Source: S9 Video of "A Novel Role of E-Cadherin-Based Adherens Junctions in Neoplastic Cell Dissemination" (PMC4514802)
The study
The authors use cultured rat IAR epithelial cells, normal (IAR-2) and transformed, and ask what part E-cadherin, a cell-cell adhesion protein, plays in the movement of transformed cells. Much of the work places transformed cells on a layer of normal cells; this movie has transformed cells alone on a flat (2D) substrate.

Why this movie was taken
The IAR-6-1 line was transformed with dimethylnitrosamine and makes its own E-cadherin. Here the cells are IAR-6-1DNE (clone E10 in the matching figure), which stably express a dominant-negative E-cadherin with a W156A mutation in the first extracellular domain, designed to block adhesive binding. A companion movie shows IAR-6-1 cells without the mutant. Single panel, greyscale transmitted light with a relief (DIC-like) look; no fluorescent marker is shown. The printed clock is in minutes, from 0' to 475', over 96 frames, so about 5 min per frame. No scale bar is visible in the first and last frames.

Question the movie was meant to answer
How do cells expressing this mutant move on a flat substrate, and how do they behave when they meet?

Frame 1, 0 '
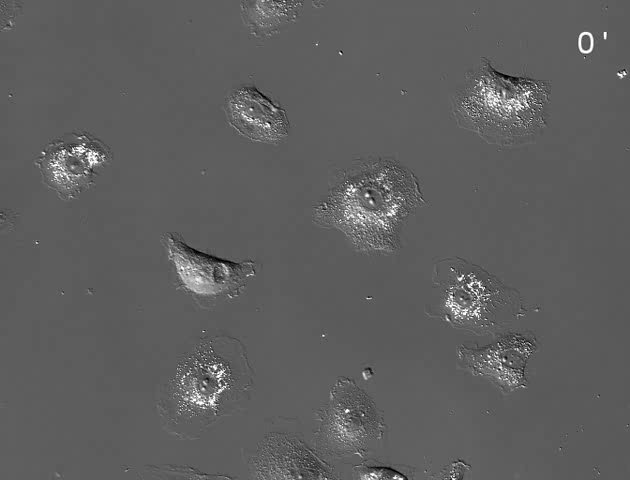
These are transformed rat epithelial cells living mostly as singles, each crawling, if it moves, by its own actin machinery. In such cells, actin polymerisation generally pushes a thin lamella forward, integrin adhesions grip the substrate, and myosin II contraction pulls in the rear. When two cells meet, E-cadherin normally binds its partner on the neighbour by swapping a tryptophan-bearing strand between outermost domains, and catenins link it to actin. The W156A mutant lacks that tryptophan; it probably also weakens the cells' own E-cadherin, perhaps by competing for partners or catenins. The experiment asks whether such cells still migrate, and whether they stick, stop or separate on meeting.

At the start most cells are well spread, with granules and vesicles crowded around a nucleus with visible nucleoli and a thin, organelle-poor lamella toward the margin. Several show little obvious polarity. The crescent-shaped cell and the one at upper right look polarised, with a smooth, concave, probably contractile edge opposite a broader convex margin, though one frame cannot prove direction. Two cells at right lie almost edge to edge, and those at the bottom are crowded, so contacts may already exist; whether they are adhesive cannot be judged yet.

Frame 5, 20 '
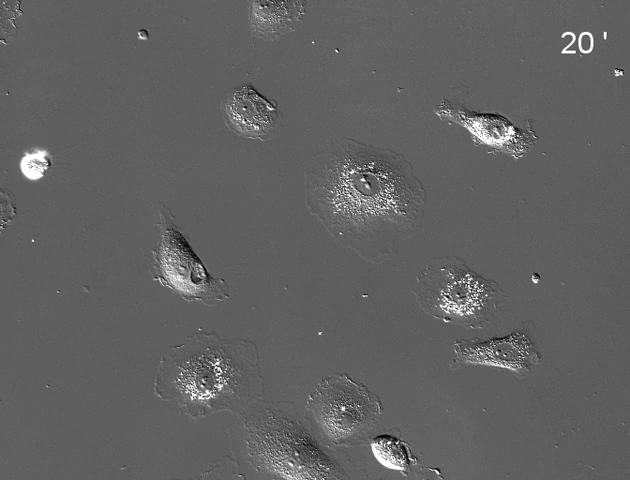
Adhesion and contraction are being rebalanced cell by cell, and within 20 minutes several cells retract or respread. The central cell first pulls its lower side into a taut, concave edge that leaves fine retraction fibres, then by 15 min pushes a new thin lamella past that edge and spreads widely. This quick reversal probably reflects myosin-driven pulling giving way to renewed actin polymerisation.

The upper-right cell's concave edge was indeed its rear: it sweeps toward the opposite margin by 10 min while the front barely advances, leaving a spindle. The crescent cell also shifts away from its concave side. The left-hand cell collapses through a crescent to a sphere, either entering mitosis or detaching; no chromosomes can be seen to decide.

The right-hand pair, nearly touching before, remain separate. The lower-left cell's lamella now reaches its neighbour at the bottom, but adhesion cannot yet be judged.

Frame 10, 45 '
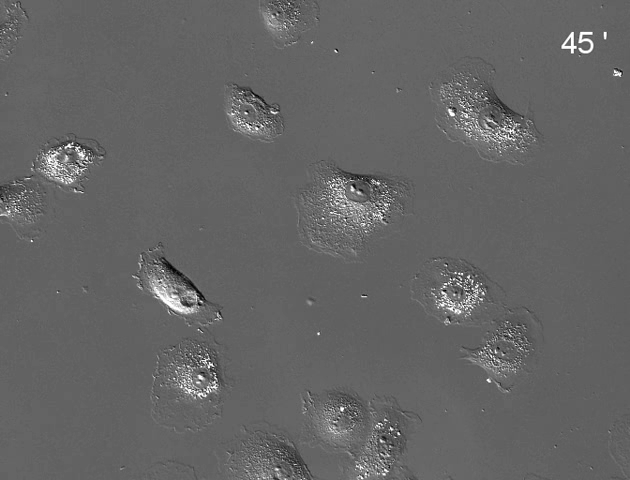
The cells keep switching between contraction and spreading, and new contacts are now forming. The left-hand sphere stays round until 30 min, then flattens by 35 to 45 min as apparently one cell. This argues against a completed division and against terminal detachment; transient contraction with loss of adhesion is more likely. Its margin now touches the left-edge neighbour.

In the central cell, the retracting edge moves from the lower right to the top while the lower right respreads and the nucleus hardly travels. Contraction without stable front-rear polarity would do this. The crescent cell's upper tail thins to a fibre by 35 min and is released by about 40 min, leaving a compact body with ruffles at both ends. The upper-right spindle respreads.

The lower-left cell withdraws the lamella that had reached its bottom neighbour, so that contact was not held. The compact bottom cell spreads against its neighbour and remains apposed from about 30 min, and the right-hand pair now meet at their lamellae. Apposition alone does not show E-cadherin adhesion; how these contacts end will be more telling.

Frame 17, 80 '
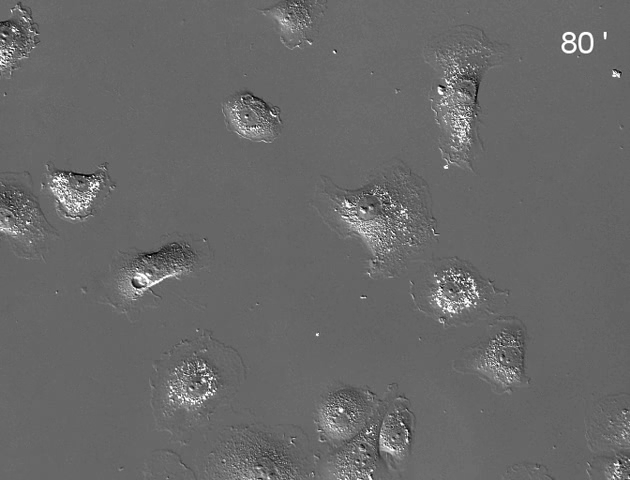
Contacts made by these cells are proving short-lived, though not all of them fail. The right-hand pair pull apart between 50 and 65 min, as the lower cell narrows and withdraws its lamella. Fine strands still span the gap at 60 to 65 min and are gone by 70 min. They could be weak adhesions drawn out under tension, or retraction fibres left on the substrate. By 80 min the lower cell's new lamella is almost back at its neighbour. The left-hand cell and its left-edge neighbour also come apart by about 60 min, with no stretched bridge visible between them. Weak E-cadherin binding would allow all this, but brief lamellar overlap before adhesion matures would too. The bottom pair stay apposed, and a third cell moves up beside them with a concave rear, so close packing is still possible.

The crescent cell changes axis: its lamella spreads at the upper left, its tail releases by 70 min, and the body then elongates almost crosswise, with a taut edge and retraction fibres where the tail had been. Contraction probably resets its polarity. The central cell shifts protrusion to its right side while two other margins turn concave, whereas the small oval cell barely moves.

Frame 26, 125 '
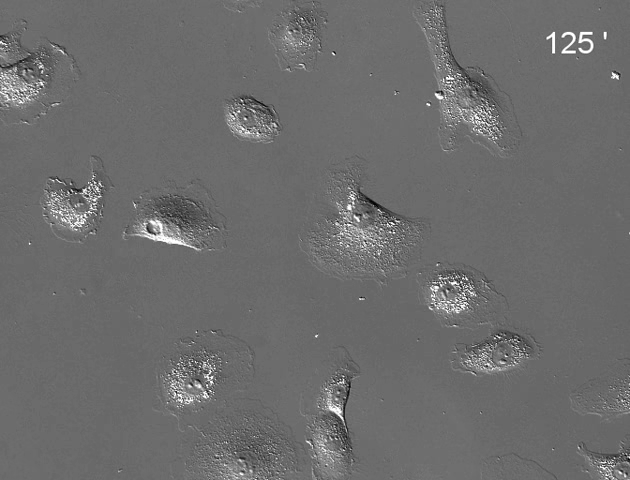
Polarity is now holding in one cell while most others keep resetting theirs. The crescent cell respreads, then by 120 to 125 min forms a fan, with one taut edge opposite a broad lamella, and its body has shifted toward the lamella side. Persistent rear contraction probably confines actin protrusion to that front. In the left-hand cell, by contrast, the concave edge moves around the body and returns to the top with little net travel. The central cell likewise swaps retracting sides around a nearly fixed nucleus. The upper-right cell appears to reverse: its broad upper lamella narrows to a long tail as a new lamella spreads at the opposite end.

The bottom group changes partners. The vacuolated cell of the original pair, apposed since about 30 min, draws its upper side into a taut edge and withdraws out of view by about 105 min. The third cell takes its place beside the remaining one, then slides around it to lie above it, its taut side running to the contact. Such a contact holds, yet permits slippage; residual adhesion or mere crowding could explain that.

The right-hand pair overlap again from 85 min, are drawn apart with a short stretched strand between them at 100 min, separate by 105 min and touch once more by 120 to 125 min. So these contacts can bear a little tension before they fail.

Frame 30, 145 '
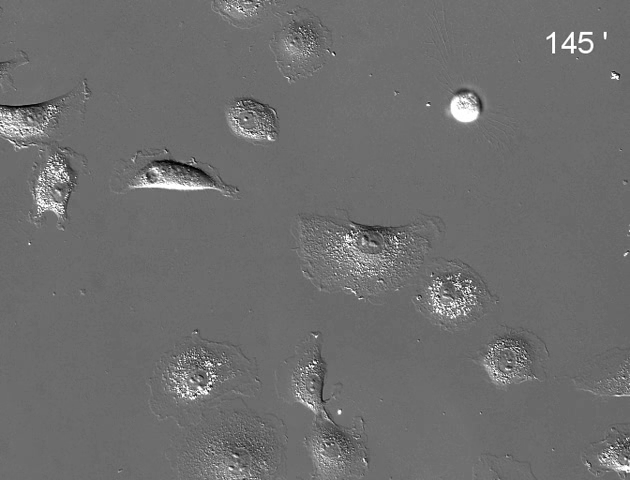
Contraction now dominates the upper-right cell: still elongated at 130 min, it collapses to a blebbed body by 135 min and a sphere by 140 min, leaving retraction fibres fanned out where its tail and front had gripped. Mitotic rounding is possible, but the left-hand cell's earlier rounding and recovery shows that shape alone cannot tell.

The crescent cell keeps its polarity, moving about half its length in 20 min with a taut rear and ruffling front. The central cell withdraws its upper tail and finally moves its nucleus away from that concave edge, so its polarity is probably strengthening. In the left-hand cell the concave edge swings from top to side to bottom, and its new lamella meets another cell that has come in from the upper left edge. Its earlier left-edge neighbour had already gone out of view.

The right-hand pair separate again. The bottom pair's contact narrows to a drawn-out neck, suggesting residual adhesion can bear tension, unless the tail is held by substrate beneath.

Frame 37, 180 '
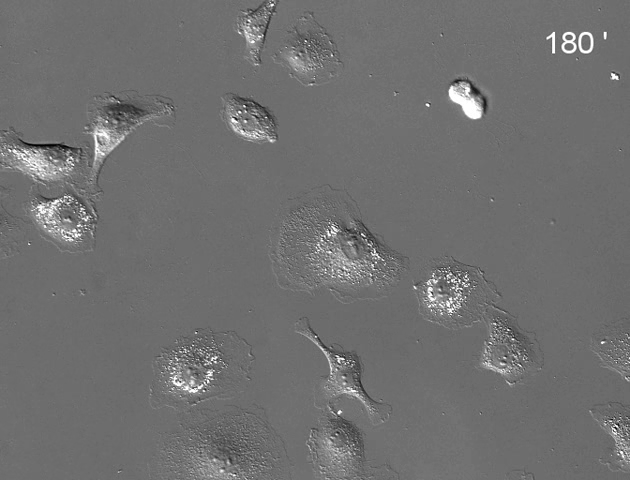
The upper-right cell was in mitosis: it stays round until about 160 min, elongates by 170 min and is cleaved into two lobes by 175 min, as a contractile actomyosin ring would do. Its daughters lie roughly along the line of the old retraction fibres, which in other cells help orient the spindle (PMC4910015).

The crescent cell's persistent run ends at a neighbour. It releases its tail by 155 min, meets the left-edge cell's advancing lamella around 160 to 170 min, then builds a new front on the far side, leaving a narrow tail near the contact. The neighbour also withdraws its protrusion. This resembles contact inhibition of locomotion, though the crescent cell has turned before without contact.

The left-hand cell draws back to a thin neck at its contact by 150 min, then respreads against the same neighbour. The bottom pair's neck is lost by 160 min; the two lie apart at 175 min and are only just touching again at 180 min, so any residual adhesion there yielded. The right-hand pair touch from 165 min, are pulled to a fine strand at 170 to 175 min and overlap again at 180 min. The lower-left granular cell and the broad cell below it have stayed edge to edge since about 140 min. The central cell's retracting edge swings from top to right, weakening my suggestion of strengthening polarity.

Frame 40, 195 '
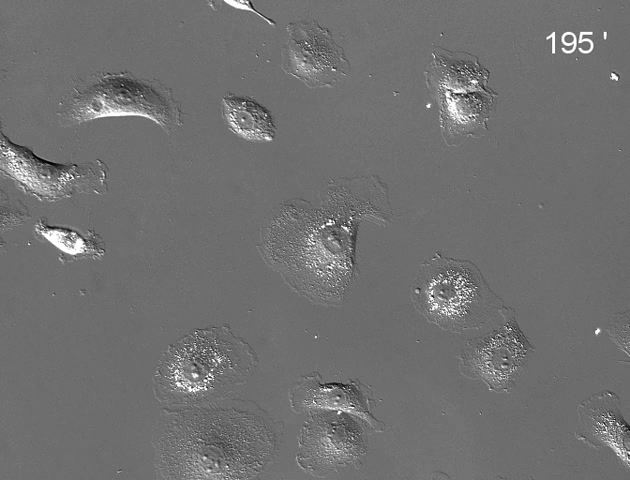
The three-cell contact on the left breaks up, each cell acting differently. The crescent cell reels in its narrow tail by 190 min and becomes a fan, its taut rear facing the former contact and its lamella leading away. The left-hand cell contracts from 185 min into a compact body trailing retraction fibres, then starts to ruffle at its ends. No stretched bridge holds them, so any adhesion was weak or immature. The left-edge cell pushes a new lamella into the vacated space, so contact inhibition, if it acted, was brief in that cell.

The daughters begin to spread by 190 min and are flat by 195 min, as integrin adhesion resumes after mitosis. They stay pressed together along a sharp boundary, which could be adhesion or simply their recent division.

The bottom pair's upper cell retracts its long tail by 195 min and settles broadly against its neighbour. The right-hand pair stay in touch. The central cell tightens its right edge while extending a lamella above it.

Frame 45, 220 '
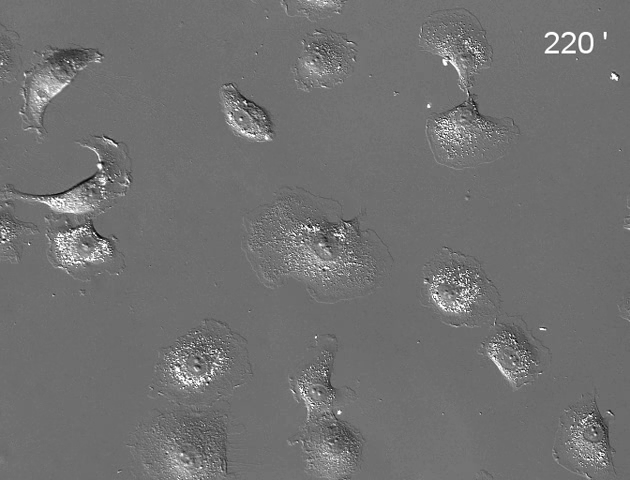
The daughters are now pulling apart as each builds its own front, facing away from its sister. From 205 min the boundary between them opens, leaving fine strands, and by 220 min two fans with opposed lamellae are joined only through a drawn-out neck. So their earlier close apposition was not a lasting adhesive junction. The neck is probably the cytokinetic bridge, with traction helping to stretch it, though residual adhesion could also hold there; abscission cannot be judged.

The crescent cell swings its taut rear around and keeps moving away from the former contact. The left-edge cell follows into the space, its lamella nearly meeting the crescent cell at 210 min before they part. The left-hand cell respreads and renews contact with it by 215 min.

The bottom pair's upper cell turns outward, narrowing their contact but keeping it. The right-hand pair part by 205 min and lie close again at 220 min. The central cell withdraws its upper lamella as its right side respreads, another polarity reset.

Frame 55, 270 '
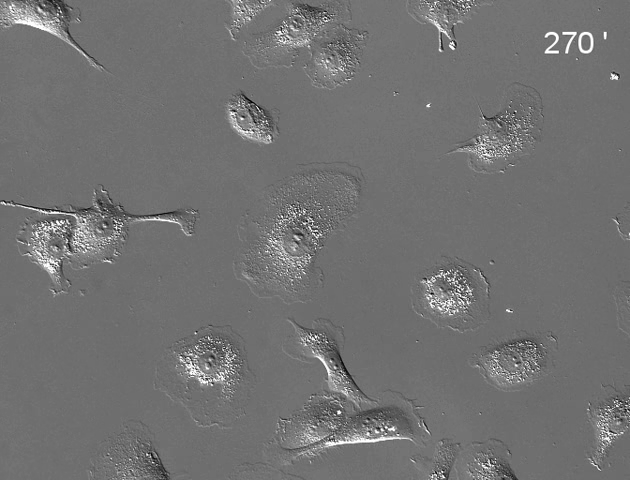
The daughters complete their separation. As their fronts pull away from each other, the neck is drawn into a long thread that parts between 255 and 260 min. The upper daughter then reels in its tails, while the lower one swings its front sideways, as if freed from a mechanical tether. The thinness and persistence of the thread favour a cytokinetic bridge, though abscission cannot be told from rupture.

On the left, the left-edge cell releases its tail by 230 min, then grows two opposing lamellae that stretch it across the left-hand cell. By 270 min its body drops beside that cell, leaving thin processes. This contact has lasted about 55 minutes despite remodelling, so not every contact is brief; residual adhesion is possible. The broad cell at the bottom, by contrast, pulls one side into a straight taut edge with retraction fibres behind it and by about 240 min leaves the lower-left cell, ending a contact of some 90 minutes.

The bottom pair's upper cell detaches by 245 min, turns, and returns to contact by 270 min, as a newcomer, possibly the vacuolated cell that left earlier, slides along its neighbour. The right-hand pair touch until 230 min and are apart from 235 min, and the central cell resets its polarity again.

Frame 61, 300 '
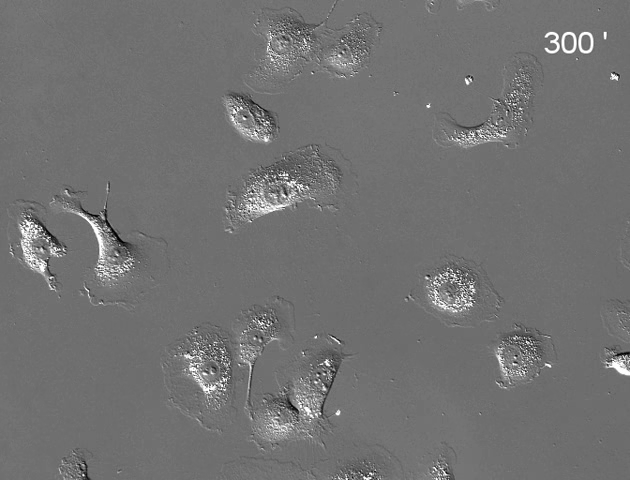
Contacts that lasted longer are now giving way too, as contractile cells redirect their fronts. The left-edge cell withdraws its long side processes by 290 min, then parts from the left-hand cell by 295 min. Its side facing that cell becomes a taut, concave rear while a lamella spreads on the far side. The contact lasted about 75 minutes, yet only fine fibres remain in the gap, so my suggested residual adhesion was weak at best.

In the bottom group, the upper cell detaches by 275 min and pushes a lamella leftward, touching the group again with its lower end at 285 to 290 min. On reaching the granular cell on that side it narrows and builds a new front at its opposite upper end, leaving a thin tail toward the group. This resembles contact inhibition. The newcomer pivots upright but keeps contact with its neighbour.

The central cell finally travels: it narrows, and its nucleus moves clearly upward, away from a newly concave lower edge. The lower daughter releases its tails, then forms competing lamellae at both ends, so losing its single front. The right-hand pair touch once more at 280 to 285 min and part again by 295 min.

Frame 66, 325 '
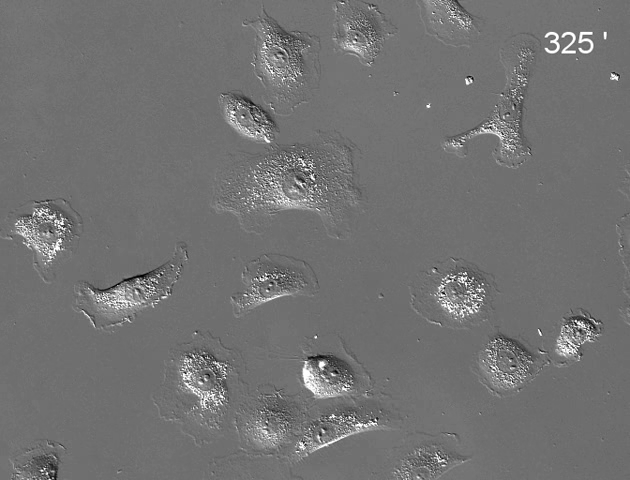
Contractile retraction now breaks up the bottom group's last lasting contact. The newcomer, still joined to its neighbour at 300 min, draws its facing side into a taut concave edge by 305 min and is largely free by 310 to 315 min. It then narrows to a bar and bulges into a thick body with a residual lamella. Its nucleoli remain visible, so this is probably contraction rather than advanced mitosis. Another cell moves in below and abuts the vacated neighbour, so detachment does not prevent new contacts.

The upper cell of that group releases its tail by 310 min and becomes a fan travelling away from the group. The touching pair at the top are apart by 305 min without a long bridge, consistent with weak adhesion.

The former left-edge cell reels in its tail, while the left-hand cell compacts and respreads. The lower daughter now has three competing protrusions. A cell entering from the right is round from 305 to 320 min, then respreads by 325 min as apparently one cell, nearly touching the lower right-hand cell's narrow protrusion. Like the left-hand cell earlier, it can round and recover without dividing.

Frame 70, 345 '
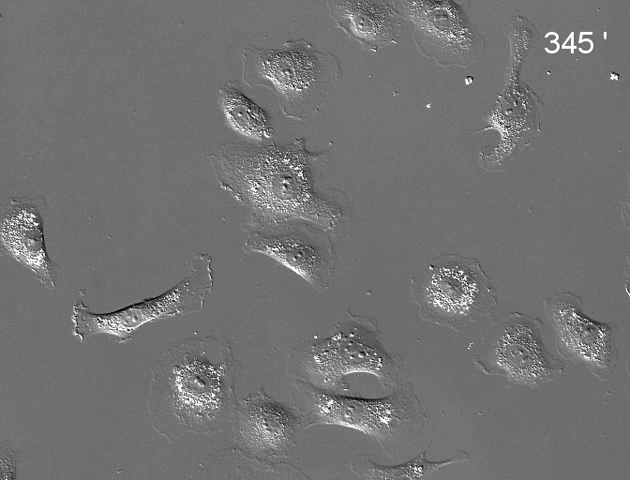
The contracted newcomer in the bottom group respreads, so its thickening was indeed transient contraction, not mitosis. It abuts the cell below until 335 min. Then both draw their facing edges into taut arcs, opening a widening gap by 345 min while lamellae still meet on either side. Contractility probably overcomes the middle of this contact first; the remaining links could be adhesion or mere overlap.

The fan that left this group swings its concave rear around and travels upward, until its lamella meets the central cell at 340 to 345 min. Neither has visibly recoiled, though too little time has passed to judge. The central cell has shifted retraction from its lower edge to its right side, resetting polarity again.

The lower daughter reels in its left arm and gathers its body around a lamella on the opposite side, so competing fronts are resolving. The lower right-hand cell touches its respreading neighbour around 330 to 335 min, yet a narrow gap separates them by 345 min.

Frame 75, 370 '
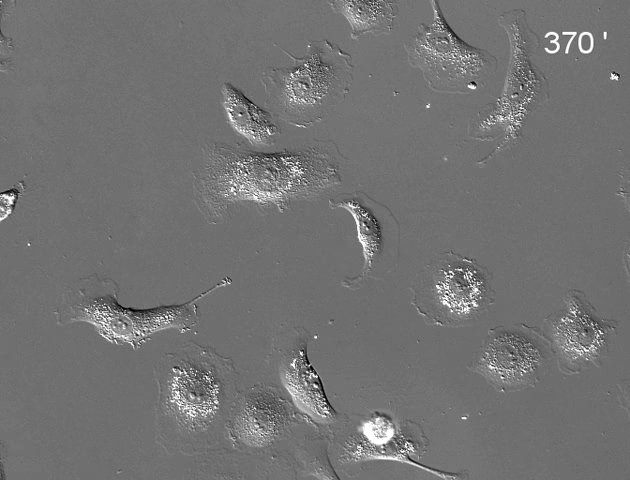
The fan's meeting with the central cell ends in a redirection that resembles contact inhibition of locomotion. From 350 min its body rounds away, leaving a tail at the contact that thins to a thread by 365 min and has released by 370 min. A broad lamella now faces away from the central cell, opposite a taut rear. The tail could mean brief, weak adhesion to that neighbour, or simply a slow-releasing substrate grip. The central cell respreads sideways with little nuclear travel.

In the bottom group, the gap between the two cells briefly closes at 350 min, then both contract and separate by 355 min. The upper one becomes a crescent whose lower end approaches its left neighbour. The lower one narrows to a thick spindle, then a bright sphere against, and perhaps over, a cell arriving from below. Mitosis or transient contraction are both possible.

The elongated left-hand cell pulls its right arm into a thin tail as a lamella grows at the opposite end. The lower right-hand pair touch again.

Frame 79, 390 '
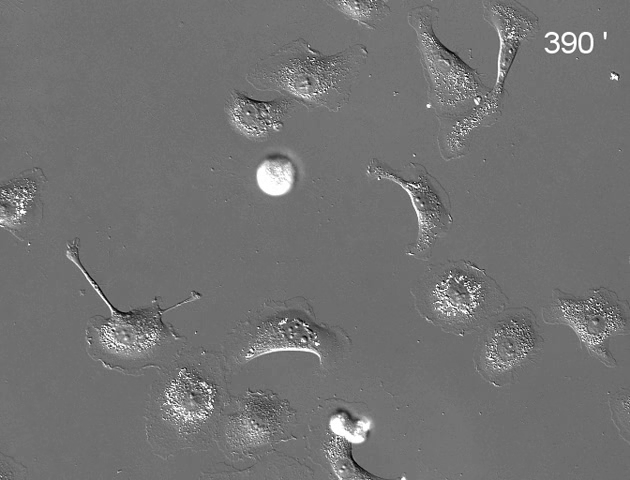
The central cell abruptly abandons its spread shape. It is broad at 370 min, a lobed body by 375 min and a sphere from 380 to 390 min, so cortical contraction and loss of adhesion outpaced any crawling. Mitotic rounding or transient collapse would both fit. The bottom sphere stays round until 385 min and becomes two-lobed at 390 min. This may be cytokinesis, although the central cell was also lobed while collapsing, so the next frames must decide.

The fan keeps moving away from the central cell with a taut rear. The crescent leaving the bottom group swings its concave edge round by 385 min to face the group, its lamella leading away. The elongated left-hand cell turns both arms into tails and spreads a third front downward, where it nears its neighbour.

In the upper right, two cells meet by 385 min and partly overlap, while the lower right-hand pair part again. Contacts thus remain easily made and lost.

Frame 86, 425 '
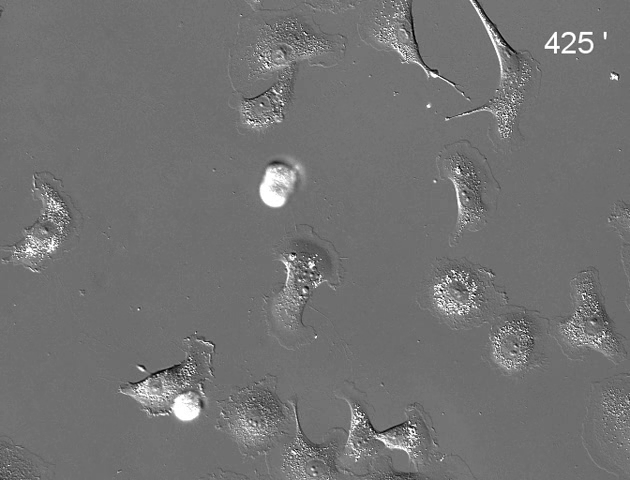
The bottom sphere was in mitosis: its lobes part by 395 min and spread as two daughters by 410 min. They then pull outward into two bodies joined by a narrow neck, repeating the earlier sister separation, so recent division again does not produce a broad, lasting junction. The central cell stays round until 420 min and becomes two-lobed at 425 min, probably entering cytokinesis.

In the lower left, the broad granular cell rounds up between 400 and 410 min, leaving radial retraction fibres. The elongated left-hand cell releases its long tail by 415 min and spreads its lamella against this sphere, perhaps under it, without yet recoiling.

The upper-right pair separate by 415 min. Fine strands span the gap between them at 400 to 405 min, then each is left with its own thin tail. The fan meets the lower cell of that pair at 405 min and pulls away with a thread stretched between them at 410 min, gone by 415 min; its taut side then flips. Brief, weak adhesion would draw out such threads, but substrate-held fibres could too. The crescent cell stretches, releases its lower tail by 420 min, then respreads at both ends, so polarity remains unstable.

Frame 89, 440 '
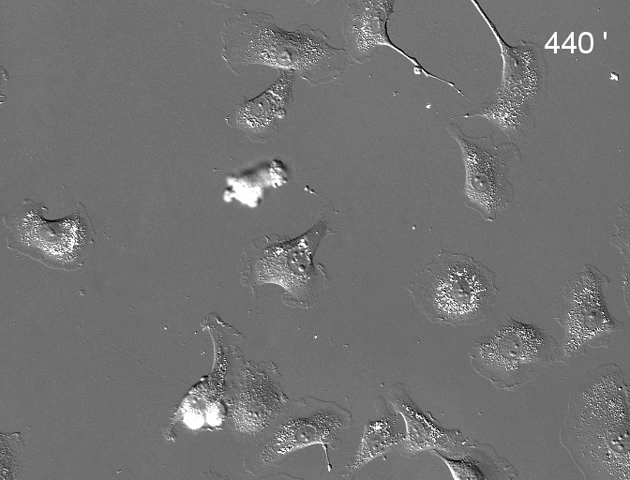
Cleavage is attempted in both rounded cells, with different progress. The central cell's lobes are separated by a deep cleft at 430 to 435 min, blebbing at their outer ends. By 440 min they lie pressed together again in one heavily blebbed mass, so this cleavage does not look secure. Such blebbing, common in cytokinesis elsewhere, probably releases cortical pressure as the furrow closes. The lower-left sphere, still single at 430 min, elongates by 435 min and is two-lobed at 440 min, so its rounding too was mitotic. The elongated cell stays against it without recoiling, while it pulls in its left tail and reaches the broad neighbour on its other side.

The bottom daughters reverse their separation: both contract by 430 min, the neck shortens, and they lie side by side by 440 min. Sister separation is therefore not steady. Their neighbour releases its upper tail by 430 min and spreads a lamella on that same side, leaving a new tail opposite.

The lower-right rounded pair part by 430 min, while the far-left cell and the crescent keep shifting their taut edges. Weak contacts and unstable polarity persist.

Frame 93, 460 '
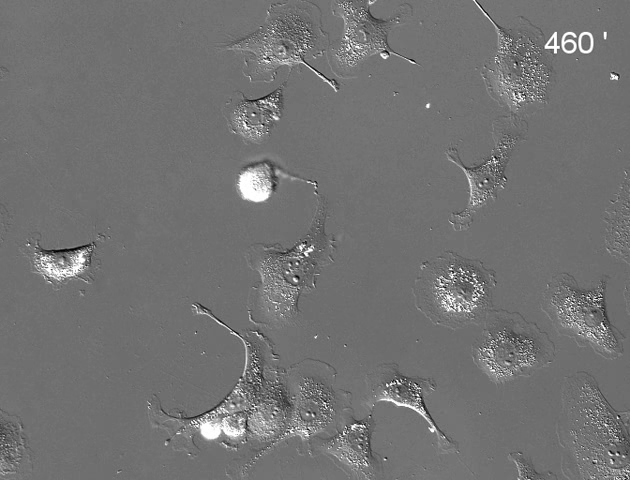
Only the lower-left division is clearly progressing. Its two lobes separate into distinct rounded daughters by 455 to 460 min, the inner one dimmer, so probably already flattening. The central cell's two lobes instead merge into a single sphere by 460 min. Its furrow had cut deeply and then regressed, so failed cytokinesis is the likeliest reading, although chromosomes cannot be seen and one daughter could hide another. As its blebbed end shrinks, a thin beaded process is left, ending beside the arm of the neighbour below. Small beads had lain on the substrate there since 440 min, so this is probably a retraction fibre rather than an adhesive tether.

The elongated cell does not recoil from the dividing pair. It stretches a long contractile arc past them, growing a lamella beyond them from 445 min while its upper arm thins to a tail. It stays packed against the broad cell, which a third cell now joins, so weak adhesion need not prevent crowding.

The bottom sisters part by 450 min and lie nearly corner to corner at 460 min, the outer one arched by a taut edge. The far-left cell spreads at 450 min, then contracts abruptly to a compact crescent by 460 min, keeping to its unstable polarity.

